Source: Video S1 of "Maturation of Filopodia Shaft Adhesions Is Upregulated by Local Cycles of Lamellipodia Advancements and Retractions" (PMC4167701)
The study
The authors film rat embryonic fibroblasts (REF52) as they spread on fibronectin-coated glass or soft gels, and measure how integrin adhesions associated with filopodia change over time and how this relates to the movement of the nearby lamellipodium.

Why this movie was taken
It is the basic example of an adhesion at a filopodium tip in an untreated cell on fibronectin-coated glass. The cell stably expresses β3-integrin-EGFP (green, marks integrin clusters at cell-substrate adhesions); the cell membrane is stained with the lipid dye DiI (red). Single panel, confocal overlay of both channels, showing part of the cell edge. The white rectangle marks the region the authors magnified for analysis. One frame every 20 s; the caption gives 44 min 20 s to 61 min 20 s after plating (17 min), while the printed clock runs from 0 to 1120 s, so the exact time after plating is slightly unsure. 37°C. Scale bar 5 µm.

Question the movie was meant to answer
In the boxed region, how do the cell edge and the green integrin signal change over time, in position, size, shape and brightness, and how do the two relate?

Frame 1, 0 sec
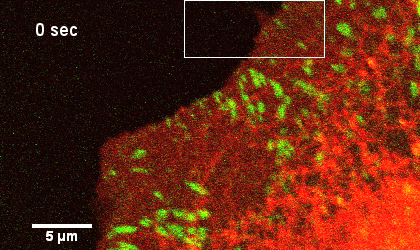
This REF52 fibroblast is partway through spreading on fibronectin, and its thin margin is already attached through many separate β3-integrin clusters. Integrins bind fibronectin outside the cell and couple through talin, vinculin and related proteins to actin inside. In spreading fibroblasts generally, Arp2/3-driven branched actin pushes the lamellipodium forward, while filopodia extend as narrow bundles of parallel actin. Retrograde flow and myosin II pull on adhesions, which either dissolve or enlarge and elongate along the force. The experiment asks how an adhesion associated with a filopodium changes as the neighbouring lamellipodium moves.

DiI outlines a thin peripheral sheet and is much stronger toward the cell body, where the cell is thicker and probably holds internalised, dye-labelled membrane. β3-integrin-EGFP marks short, elongated patches, many pointing roughly toward the nearest edge, as expected for adhesions under tension; the larger ones lie several micrometres inside the margin and have probably matured there. In the boxed region the edge is concave and carries one short, pointed projection, possibly the base of a filopodium. Only small, weak integrin clusters sit behind it, and no distinct cluster is visible in the cell-free space ahead. A thin shaft could escape detection at this noise level, and one frame cannot show whether this edge is advancing.

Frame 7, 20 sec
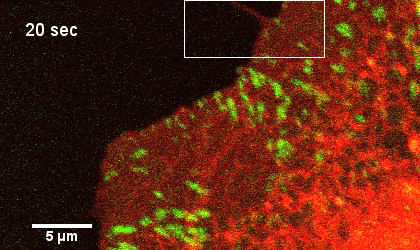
The cell now shows a filopodium in the boxed region: a thin, DiI-stained shaft runs outward from the pointed projection for about 3 µm and leaves the field, so its tip cannot be seen. This supports the earlier guess that the projection was a filopodium base. If the whole visible shaft grew in 20 s, it lengthened at nearly 10 µm/min, fast but possible for formin- or Ena/VASP-driven polymerisation of bundled actin. Alternatively, an existing shaft swung down into the confocal plane near the glass; one interval cannot separate these.

No distinct β3-integrin cluster marks the visible shaft, so it shows no adhesion yet. Close to the base the concave edge has barely moved, but just toward the far corner it already draws back by 0.2-0.5 µm, so membrane there is probably losing its actin support. Weak clusters persist behind the base. Deeper in the cell, the mottled DiI pattern rearranges, probably through vesicle traffic, while the large integrin patches hold position, as expected of adhesions anchored to fibronectin.

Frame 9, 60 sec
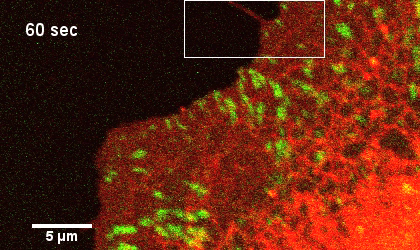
The filopodium persists while the membrane beside its base draws back. Its DiI-stained shaft stays straight and rooted at nearly the same place throughout, so it is more than a momentary protrusion, but its tip remains outside the field. The neighbouring concave edge retreats by roughly 0.4 µm, leaving the base more prominent. Here, actin assembly is probably losing to retrograde flow and membrane tension. The filopodium may be anchored by an adhesion at its unseen tip, but persistence alone does not show this, and no distinct β3-integrin cluster lies along the visible shaft. Small clusters remain just behind the base.

Elsewhere the same cell is protruding: the lamellipodium at its far corner advances about 0.5-0.8 µm, near 1 µm/min, presumably through branched actin growth. The integrin clusters behind that corner keep their positions, so the membrane is moving past adhesions fixed to fibronectin. Protrusion and retraction are therefore controlled locally, and the edge by the filopodium is not yet advancing.

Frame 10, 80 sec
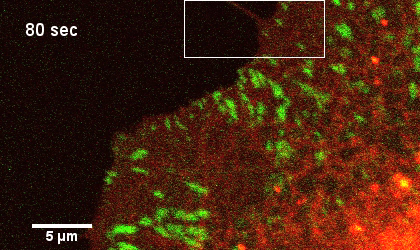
The lamellipodium at the far corner has switched from protrusion to withdrawal. Its flank drops back by up to about 1 µm in 20 s, faster than it had advanced, while the margin just beyond it pushes out by roughly half a micrometre. Such local alternation is typical of spreading fibroblasts: when branched actin assembly falters, retrograde flow and membrane tension draw the edge in. β3-integrin clusters stay put, and one that lay about 1 µm inside the margin now sits almost at the edge, so the membrane is retreating toward fixed adhesions that may limit further withdrawal.

DiI falls by about 40% at once in the thin sheet and in the thicker lamella behind it, while β3-integrin barely changes. That points to an altered DiI recording rather than membrane loss or a focal shift, which should have changed both signals, so the withdrawal is probably real.

In the box, the filopodium keeps its course. Its shaft looks fainter for the same reason, and its outer part carries integrin barely above noise. Its neighbouring edge has essentially paused, and no distinct integrin cluster has appeared along the shaft.

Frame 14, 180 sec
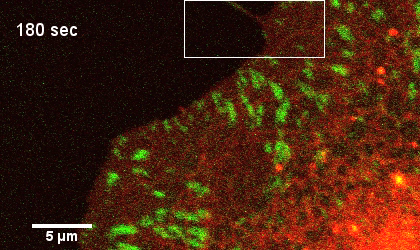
The filopodium is beginning to gather β3-integrin. From about 120 s its outer visible shaft carries a clear integrin signal, where at 20-60 s it showed DiI with almost none; the DiI signal does not rise with it, so this is recruitment rather than a focal change. It could be a shaft adhesion on fibronectin, or the inner end of one nearer the unseen tip, and it weakens somewhat at 180 s. The two flanks of the filopodium behave differently meanwhile. The concave edge draws back another 0.5 µm or so over 100 s, whereas the membrane on the opposite flank creeps outward and fills roughly a quarter of the gap there. Integrin accumulation therefore starts before any clear advance of the concave edge.

The far corner protrudes again after its withdrawal. Its outer flank advances by roughly 0.5-1 µm, mostly after 140 s, leaving the cluster that had sat at the edge clearly inside the margin. That adhesion has enlarged by about half and may have held the membrane until actin assembly resumed. The adjacent flank meanwhile loses its bulge and straightens, as expected if tension pulls membrane taut between anchored adhesions.

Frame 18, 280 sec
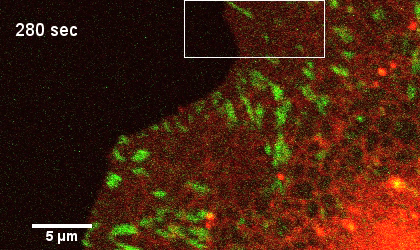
The lamellipodium beside the filopodium has switched from withdrawal to rapid protrusion, and it sweeps outward along the integrin-bearing shaft. The concave edge has started forward by 200 s and gains 2-3 µm by 280 s, while the gap on the shaft's other flank closes by 260 s; renewed branched actin assembly presumably drives both.

β3-integrin along the shaft meanwhile strengthens into a narrow streak about 2.4 µm long. It was strongest on the outer shaft at first and then builds toward the base, which by 260 s is the brighter part, so the adhesion assembles inward as the membrane surrounds it. Its confinement to the former shaft line argues against diffuse integrin in the arriving membrane. In U2OS cells, too, adhesion-protein clusters on stable filopodium shafts become focal adhesions once the lamellipodium advances over them [PMC6345628]. A small cluster that lay at the old edge is left 2-3 µm inside.

The shaft signal preceded the advance. The adhesion may resist retrograde flow and favour protrusion, but sequence alone does not prove this, and the edge also advances well to the side of it. Protrusion remains local: the far corner's outer flank draws back about half a micrometre.

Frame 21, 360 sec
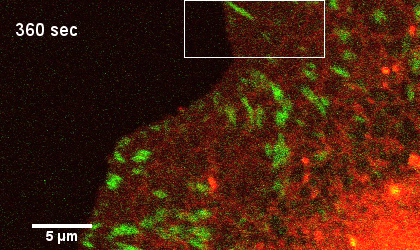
The β3-integrin adhesion on the former filopodium is consolidating while the lamellipodium around it slows sharply. Beside the streak the edge nearly stalls. Farther along, where it still lagged, it gains only about 0.5 µm in 80 s, which evens out the concavity. Branched actin assembly is probably now almost balanced by retrograde flow and membrane tension.

The streak keeps its place and slant, but becomes brighter and more continuous, perhaps extending slightly toward the cell body. Such growth would fit integrin recruitment under actomyosin pull, though force is not measured here. Because it continues as protrusion slows, strengthening does not require a fast-moving edge, nor does a stronger adhesion guarantee one.

The small cluster left behind by the advance fades, and several weak clusters along the flank toward the far corner also dim, while large patches persist. These small adhesions are probably disassembling, and their loss beside a brightening streak argues against a general focal shift.

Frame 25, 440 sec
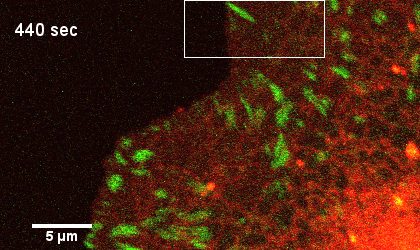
The lamellipodium has come to rest around the former filopodium while its β3-integrin adhesion keeps maturing. Over 80 s the boxed edge shifts by no more than about 0.2 µm and straightens, so actin assembly and retrograde flow are probably near balance. The streak, now nearly 3 µm long, holds its outer end close to the margin and its outward slant. It becomes brighter and smoother, with at most a slight inward extension, as expected if integrins are added to an adhesion under inward pull. This strengthens the earlier point that adhesion growth does not need an advancing edge. The edge also holds its ground rather than falling back as it did before, which would fit stabilisation by the adhesion, though a pause alone cannot prove it.

A very faint integrin signal just behind the margin beside the streak may be a nascent adhesion. The small cluster left inside remains weak. Large patches elsewhere keep their positions, and DiI-bright vesicles shift near the cell body, so membrane traffic continues while the adhesions stay anchored.

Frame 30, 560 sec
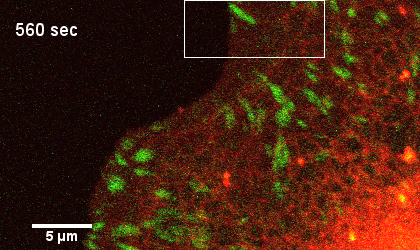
The lamellipodium beside the former filopodium has just gone through one small withdrawal and recovery. By 480 s the concave edge a few micrometres from the adhesion dips in by 0.6-0.7 µm; it pushes out again from 520 s and, toward the far corner, ends about half a micrometre ahead. Next to the outer end of the streak the margin shifts only about 0.2 µm. Such cycles are common at cell edges [PMC8942371], and the smaller excursion beside the adhesion would fit local anchorage, though it is one event.

The β3-integrin streak keeps its length of nearly 3 µm but widens, so its area grows by about a third at nearly constant brightness: it is still maturing, now sideways. The faint signal beside it roughly doubles in area along the margin, as a growing nascent adhesion would. The small cluster left inside has nearly vanished.

The far corner's outer flank also advances by about half a micrometre. Behind the concave edge, weak clusters fade while a larger patch gains a thin extension toward the margin, perhaps integrin assembling along an actin bundle. Deeper in that lobe, a broad patch loosens, suggesting partial turnover of older adhesions.

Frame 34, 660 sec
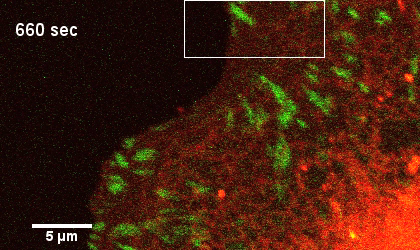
The lamellipodium around the former filopodium rests while the adhesions along it continue to grow. Over 100 s the edge moves no more than about 0.3 µm and the β3-integrin streak keeps its length and near-marginal outer end, but it broadens further, adding about a fifth to its area. The weak marginal adhesion beside it nearly doubles in area and stretches along the edge to almost 1 µm, so integrin is still being recruited at a membrane that is not advancing. No filopodium is visible where this second adhesion grows.

Farther inside, the larger patch consolidates: its thin extension toward the margin has become brighter and continuous with it, supporting integrin assembly along an actin bundle, probably under tension. A neighbouring pair of patches merges into one elongated adhesion, while the broad patch in the far lobe fragments further, as expected of turnover.

The corner itself draws back by up to about 0.5 µm and becomes angular, leaving small, compact adhesions at its margin. They may hold the membrane as tension pulls it inward between them.

Near the cell body, DiI-poor areas enlarge by 620 s and persist, possibly fluid-filled vacuoles or membrane displaced from the confocal plane.

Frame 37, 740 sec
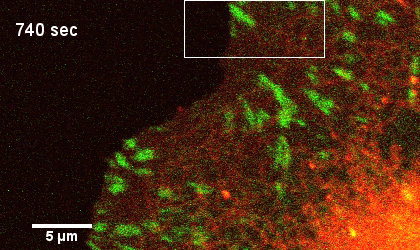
The adhesion left by the filopodium has now reached a plateau, and the lamellipodium around it is resting. Over 80 s the β3-integrin streak keeps its length, width and near-marginal outer end, and the edge beside it moves no more than about 0.2 µm. The marginal adhesion beside it holds its size. Integrin exchange and edge forces are therefore probably near balance here. Just toward the far corner, the concave edge briefly pushes out a small bulge of about half a micrometre, so protrusion has not stopped everywhere.

The far corner's outer flank draws in by up to about 0.6 µm, while its small adhesions stay in place. This supports membrane tightening around fixed attachments.

At 720 s the integrin signal jumps by about a third throughout the cell, in diffuse membrane and over the thick cell body as well as in adhesions, while DiI does not change. This is most likely a change in recording, so the clearer patches above the main lobe and near the cell body are not evidence of new integrin recruitment. The large DiI-poor area persists, but the smaller one loses its outline, so it was either transient or moved out of focus.

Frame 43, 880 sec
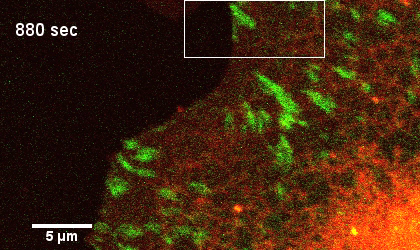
The lamellipodium beside the former filopodium now yields slightly, while the two adhesions there change in different ways. The β3-integrin streak keeps its length and width but no longer brightens, and the margin near it draws in by about 0.2 µm. The marginal adhesion extends along the edge to more than 1 µm, although the membrane is creeping inward. Just toward the far corner, where no strong cluster lies at the margin, the concave edge withdraws 0.4-0.8 µm, most where a small bulge had pushed out at 740 s. This fits anchorage resisting membrane tension, but part of it is simply that bulge collapsing.

A very faint DiI-stained sheet enters the gap beyond the boxed edge by 880 s. It may be a new protrusion, a ruffle or another cell's margin; its origin lies outside the field.

The far corner's outer flank retracts by up to roughly another 0.5 µm. A weak bridge forms between two of its clusters, giving one curved adhesion, while clusters farther along that flank weaken. The large inner patch extends slightly toward the margin, supporting continued integrin assembly there.

A DiI-bright vesicle travels inward about 1.7 µm by 800 s, then pauses, as in microtubule-based transport. DiI-poor areas near the cell body multiply, probably vacuoles or regions out of focus.

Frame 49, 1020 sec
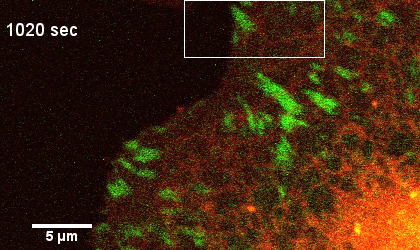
The filopodium-derived adhesion begins to shift with its margin. Over 140 s the β3-integrin streak keeps its length and width, but its outer end moves inward by about 0.3 µm and its slant steepens by roughly 10°, while the membrane beside it creeps in by 0.1-0.2 µm. The concave edge toward the far corner, without a strong marginal adhesion, fluctuates without net withdrawal, so this interval shows no sign that the adhesion protects its own stretch of edge. The streak and the far corner's marginal clusters dim by 15-20%, while the large inner patches hold or brighten, which argues against bleaching. Marginal adhesions may be losing integrin as the edge slackens, although a tilted focus could contribute.

The faint sheet beyond the boxed edge reaches furthest at 900 s and largely withdraws by 960 s, so it was a transient advance from outside the field. At the far corner the curved adhesion persists with a thin, variable middle. Clusters farther along that flank weaken further, probably through turnover.

Near the cell body, more DiI-poor areas become round, and one gains a DiI-rich rim by 1020 s. This favours membrane-bounded vacuoles over simple defocus. The travelling vesicle resumes its inward course, covering about 1 µm.

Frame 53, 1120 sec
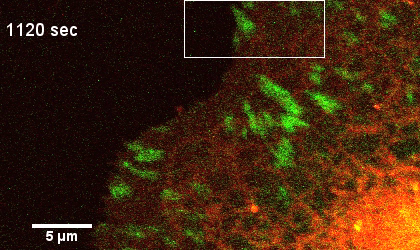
The adhesion left by the filopodium still lies at a nearly resting margin, and both creep inward. Over 100 s its β3-integrin streak keeps its length and brightness but becomes wedge-shaped, wider toward the cell body, and slides in by about 0.2 µm, much like other adhesions. The boxed edge draws back 0.1-0.35 µm and the concave edge just beyond it about 0.3 µm, so anchored and unanchored membrane yield alike. One small inner cluster fades much more than its neighbours from 1080 s, probably by turnover.

At the far corner the membrane between the marginal clusters withdraws by a further 0.3-0.6 µm and leaves short, pointed processes, perhaps retraction fibres held by those adhesions. The curved adhesion stays joined.

Near the cell body, the round DiI-poor areas lose their outlines by 1080 s and become irregular or elongated, while DiI-rich material extends outward. The rim did not persist, which weakens my earlier case for vacuoles; shifting gaps between internal membranes are equally plausible.

Across the movie, integrin on the shaft preceded the lamellipodium's advance, then strengthened and widened after the edge stopped. That order fits the adhesion supporting the edge, but one cell cannot prove it.

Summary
This spreading fibroblast holds fibronectin through β3-integrin adhesions, while actin assembly, retrograde flow and membrane tension presumably set the position of each stretch of edge. A filopodium became visible at 20 s and persisted while the concave edge beside it drew back about 1 µm by 180 s. Clear integrin signal appeared on its outer visible shaft from about 120 s. Between roughly 180 and 280 s the lamellipodium advanced 2-3 µm and enclosed the shaft, and the integrin built up inward into a narrow streak. The edge then slowed. The streak brightened and reached nearly 3 µm by 440 s, then widened at constant length until about 660 s, when it levelled off.

Between 440 and 1120 s the boxed edge crept 0.5-1 µm inward and the streak's outer end about 0.9 µm, and the streak turned steeper and wedge-shaped. A second, weaker adhesion grew along the margin beside it. Elsewhere the cell protruded, retracted and remodelled its adhesions independently. Sudden steps in DiI at 80 s and in integrin at 720 and 900 s affect the whole cell and are probably changes in recording.

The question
The movie answers partly. The sequence in the box is clear: a filopodium without distinct integrin (20-80 s), retreat of the concave edge with integrin gathering on the shaft (120-180 s), rapid advance along a strengthening streak (200-280 s), then a nearly resting edge while the streak first brightened (360-440 s) and then widened (to 660 s). The resting edge was not still: at 480 s part of it dipped 0.6-0.7 µm and recovered, while the margin at the streak shifted about 0.2 µm. Adhesion assembly thus began before the advance, and growth continued long after it slowed.

This order matches U2OS cells, where clusters on stable filopodium shafts become focal adhesions as the lamellipodium advances [PMC6345628]. The filopodium's tip lay outside the field until the membrane caught up, so tip origin and first assembly are not shown. One event cannot establish that the adhesion caused the advance or the stop, and late in the movie the edge beside the streak crept inward as much as the edge without one.

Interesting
1. Most adhesions, including the streak, lie about 0.5-1 µm further inward at 1120 than at 440 s, while a DiI-bright speck at the concave edge stays in place. Adhesions may slide under myosin pull. Confidence is moderate, because the speck may not be fixed to the glass. Track adhesions against substrate beads, with and without blebbistatin.

2. Adhesions also grow at a resting or fluctuating edge without a filopodium visible at that spot: the largest marginal cluster at the far corner goes from about 0.6 to 1.4 µm² between 80 and 440 s, and the weak one beside the streak from about 0.1 to 0.5 µm² between 440 and 1020 s. I am fairly sure of the growth, not of the cause. In U2OS cells, growth needs retrograde flow but tolerates a large drop in tension [PMC3726642]. Image actin flow and traction with paxillin, and titrate myosin inhibition.

3. A DiI-bright spot moves about 2.6 µm toward the cell body between 740 and 1120 s, with a pause. It could be an endosome carrying peripheral membrane, perhaps with integrin. I am fairly confident of the movement, but the cargo is unknown. Co-image Rab5 or Rab11 with labelled surface integrin, and depolymerise microtubules.

